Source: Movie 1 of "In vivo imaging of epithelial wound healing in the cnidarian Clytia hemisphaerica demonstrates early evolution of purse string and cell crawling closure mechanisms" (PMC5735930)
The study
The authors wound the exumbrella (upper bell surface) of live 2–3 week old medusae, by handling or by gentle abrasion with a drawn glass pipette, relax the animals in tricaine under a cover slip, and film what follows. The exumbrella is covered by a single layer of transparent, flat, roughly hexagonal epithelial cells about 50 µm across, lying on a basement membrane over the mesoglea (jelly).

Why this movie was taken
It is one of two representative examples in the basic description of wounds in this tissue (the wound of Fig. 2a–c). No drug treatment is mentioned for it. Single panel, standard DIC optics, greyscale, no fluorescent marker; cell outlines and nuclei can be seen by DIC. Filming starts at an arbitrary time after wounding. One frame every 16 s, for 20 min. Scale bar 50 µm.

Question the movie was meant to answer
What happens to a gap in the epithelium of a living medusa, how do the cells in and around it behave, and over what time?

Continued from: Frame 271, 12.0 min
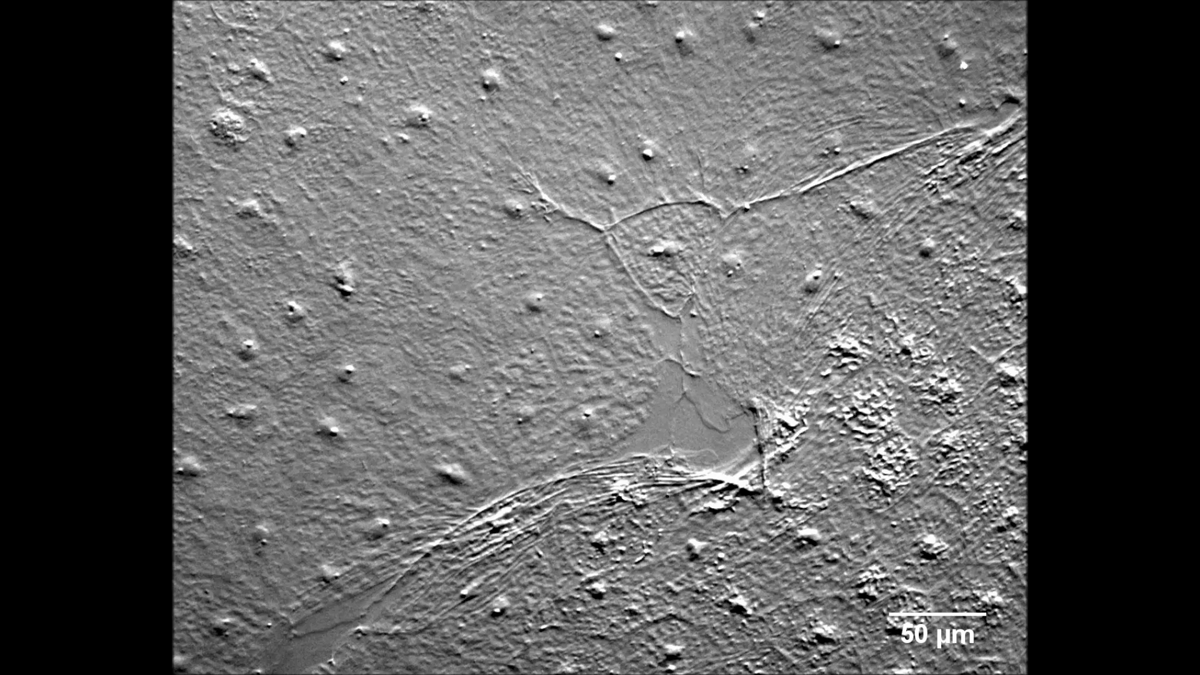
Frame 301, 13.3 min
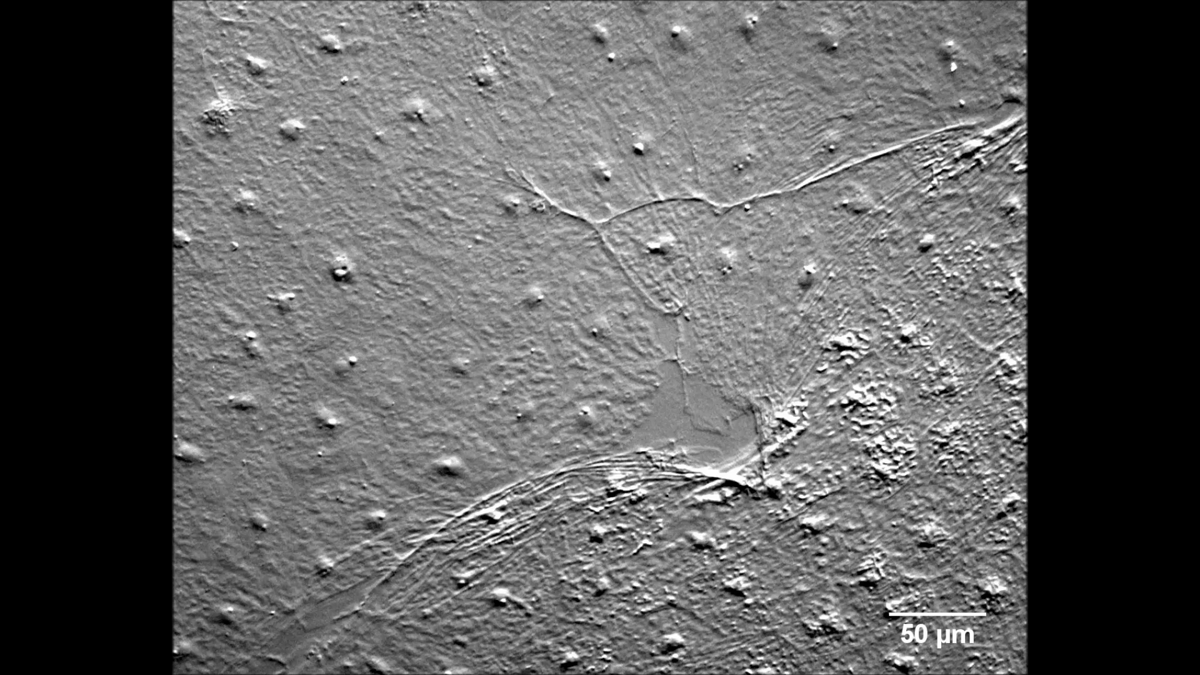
The cells are consolidating the join beneath the formerly isolated cell and continuing to close what remains, now slowly. Below the seam, the thin front from the right-hand cell has crept a few micrometres further across the main gap, probably as a lamellipodium. The opposing front can no longer be traced clearly, so DIC cannot say how much surface is still bare. The lower-left opening has narrowed again as its lower corner of tissue advanced.

Fine lines now fan more clearly from the seams into the upper tissue and the right-hand cell, suggesting that the new joins share load with cells further back, although focus also affects such fine lines. Most nuclei moved the same way, by about 5 µm below the bridge, 3-4 µm in the left sheet and only 1-2 µm beside the main seam, while the crease at the gap's right corner moved about 1 µm. Nearly all of this came in the last three frames as focus was changing. It is probably a movement or tilt of the animal rather than closure, although it did carry the lower tissue toward the gap. The strands at the lower margin show no clear shortening, and the coarse clusters persist without spreading, so nothing here revives the purse-string explanation.

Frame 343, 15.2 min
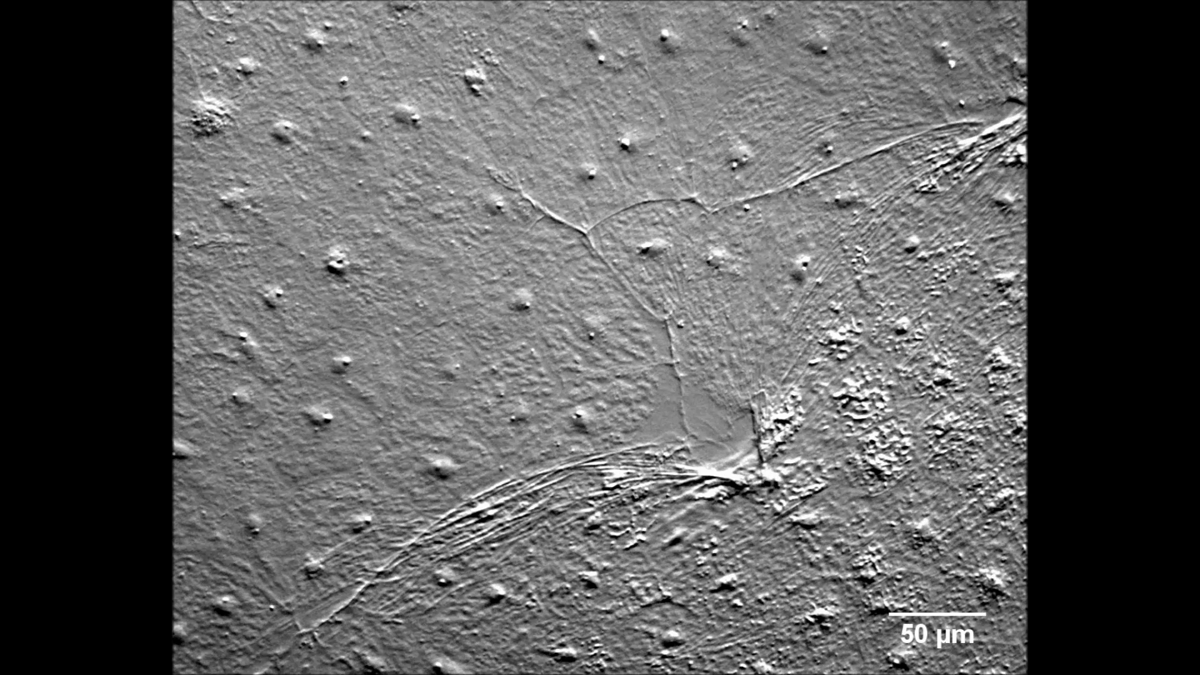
The cells facing each other across the main gap have extended their meeting line almost to the lower margin, so closure there is close to complete. The thin front beneath the formerly isolated cell, which had curved away inside the smooth area at 13.3 min, now continues from the short cross-ridge as one fairly straight line. Much of that smooth area is therefore probably already covered by thin lamellae. Faint curved edges near the right corner may border a last exposed pocket, though overlapping lamellae would look similar.

A second contact has probably formed at the lower-left opening. Since about 14.3 min a sharp line bordering the strip has ended in a small Y-shaped point with fine lines radiating from it, as in earlier seams that took up tension, although a smooth strip remains beside it.

The three-way join at the isolated cell's upper end has moved several micrometres down toward the gap, beyond the mostly sideways drift. The lower strands have not clearly shortened, so crawling followed by zipping still fits best.

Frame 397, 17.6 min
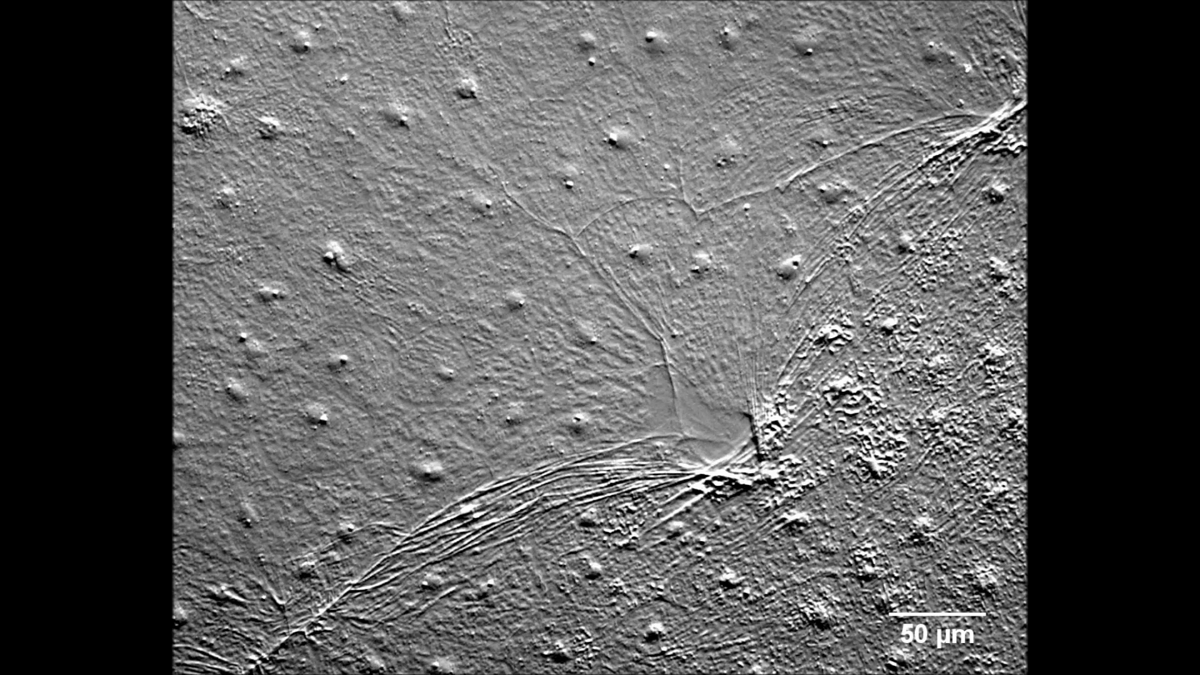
The cells bordering the lower-left opening have zipped its last visible strip of exposed surface shut. The smooth strip narrowed from the contact seen at 15.2 min and by about 16 min was a single sharp line. Short folds now fan from this line into the tissue on both sides, as at earlier seams, so the new join is probably already bearing load. This supports the earlier reading of the Y-shaped point as a real contact. At the far upper-right end of the wound, the last sliver of smooth surface has probably closed too, and strands converge there.

Closure in the main gap has slowed. The meeting line has hardly changed, and the smooth area by the anchored crease is only slightly smaller, so thin lamellae probably cover much of it, but a last bare pocket cannot be excluded.

Strands now run almost continuously from the gap's right corner toward the upper-right join. They emerged gradually, although sharper focus exaggerates them in this frame, along with the coarse texture. They may mark tension redistributed between joined regions, or folds in gathered tissue. Older seams around the formerly isolated cell look fainter despite the sharper focus, perhaps because they are flattening.

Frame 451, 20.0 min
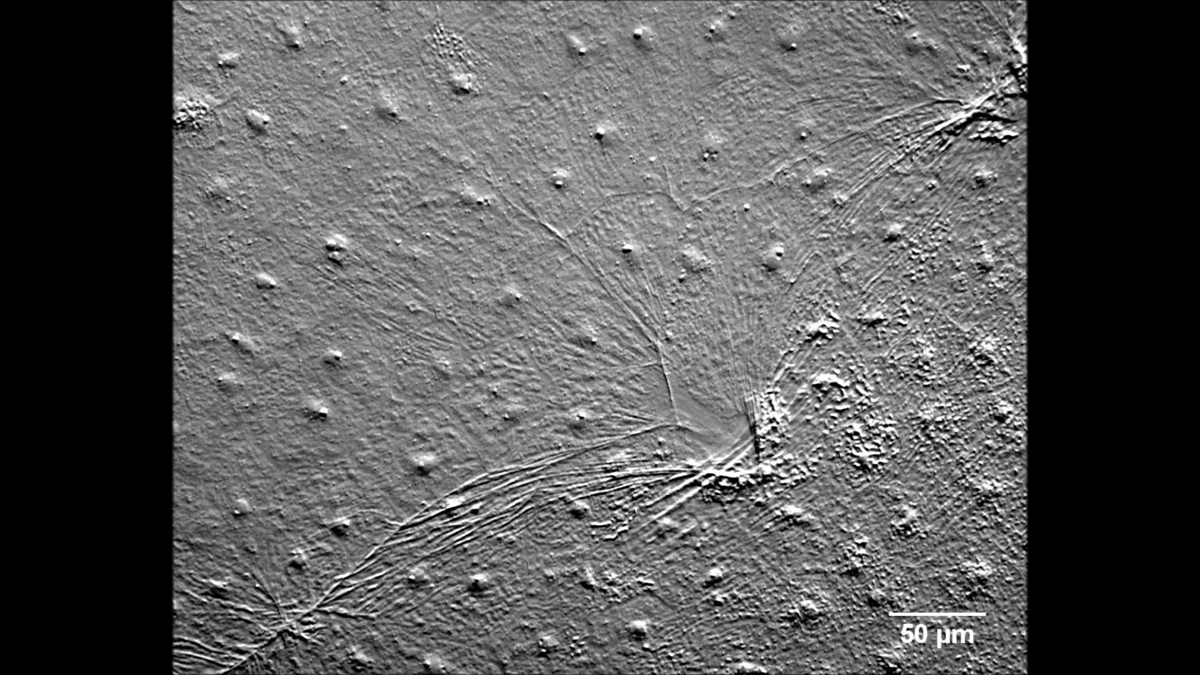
The epithelium has moved from closing the gap to gathering and smoothing its joins. Beside the meeting line, the smooth area has shrunk to a narrow wedge against the anchored crease. Fine cellular texture now reaches where it was clear, so thicker cytoplasm is probably moving in behind thin lamellae, though a tiny bare pocket there cannot be excluded.

The joins are in different states. Folds now radiate from the main seam's lower end well into the left sheet, and the lower-left and far upper-right joins have drawn into stronger stars of folds. That fits the actomyosin contraction known to follow once fronts meet in this species (PMC13329811), although DIC cannot show myosin. Between the gap's right corner and the upper-right join, the middle of the strands became fainter and broken while nearby coarse texture stays sharp, so some relaxation or flattening is likely there.

Cells right of the gap moved about 5-10 µm toward it while the crease moved only about 1-2 µm. The left sheet moved about 4 µm the same way, so roughly half of this is shared movement, and the coarse tissue shifts with its neighbours, as it did earlier.

Within 20 minutes, nearly all the visible wound has closed by crawling, contact and zipping, with contraction at the seams but no purse-string visible around the open gap.

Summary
The exumbrella epithelium is a single flat sheet whose cells can quickly become migratory and then rejoin. At 0 min, marginal cells and one nearly isolated cell already extended thin rims, probably lamellipodia, over exposed surface that is probably basement membrane. The isolated cell already touched the cell above. From the first frames the sheets on both sides moved inward together: rims and nuclei advanced in step, at up to about 6 µm per minute, while the exposed surface stayed almost still. By 2.7 min about half of the smooth area had gone, and the isolated cell shared a taut, stranded seam with the cell above. The left sheet bridged to the lower lobe at about 3.5 min, splitting the wound into separate openings. By 4.5 min about a third of the smooth area remained, and by 6.9 min less than a quarter, as joins lengthened from their first contacts. Opposing thin fronts met below the formerly isolated cell at about 11 min, and the lower-left opening was zipped shut by about 16 min. By 20 min, texture had filled most of the main gap, leaving a smooth wedge beside the anchored crease; folds radiated from the newest seams while several older ones had faded. I saw no cell division.

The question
The gap closes almost completely within 20 min of filming, by crawling and collective migration, then contact, zipping and gathering of the joined tissue. The movie answers clearly what happens and how fast: 0 to 0.8 min show spreading rims with nuclei following, 6.9 min the joined seams, 13.3 min the meeting fronts, and 20.0 min near-closure. It answers the mechanism only partly. No margin around the open gap clearly tightened like a purse-string. That does not rule out a cable: in this species one surrounds the wound without contracting while lamellipodia extend, then contracts once fronts meet (PMC13329811), which the folded seams here resemble. DIC cannot identify actin, measure tension or separate junction from overlap. Thin lamellae may hide the exact closure time, and the wound's age at the start is unknown. Brief movements of the animal, notably near 8.5 and 13 min, and later drift limit interpretation of some displacements.

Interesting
1. Strands and folds appeared at individual seams within a few minutes of contact, while the main gap was still open. Loss of exposed basement membrane has been proposed to trigger contraction (PMC13329811); here the trigger may act locally, seam by seam. Moderately likely, since the folds followed each visible join, but folds could also be passive. Test with live actin, myosin and junction reporters, laser cuts across new seams, and myosin inhibition.

2. The dark crease at the gap's right corner hardly moved during the first 9 min, like the exposed surface, and beside it lay the last smooth wedge. It may be a fold in the underlying matrix, or stiff or adherent tissue. The delay is clear, its cause speculative. Thin fronts did extend beside it, which argues against complete loss of basement membrane there. Test by labelling basement membrane and adhesions, making local matrix lesions, and cutting the crease.

3. Coarse texture persisted in cells near that corner, with patches stopping at junctions early and becoming discrete clusters later. It may mark damage or slackened, wrinkled membrane. That it belongs to individual cells is fairly likely; its nature is unknown. Test with membrane, calcium and permeability dyes, gentle stretching, and longer filming to see whether these cells recover or are lost.

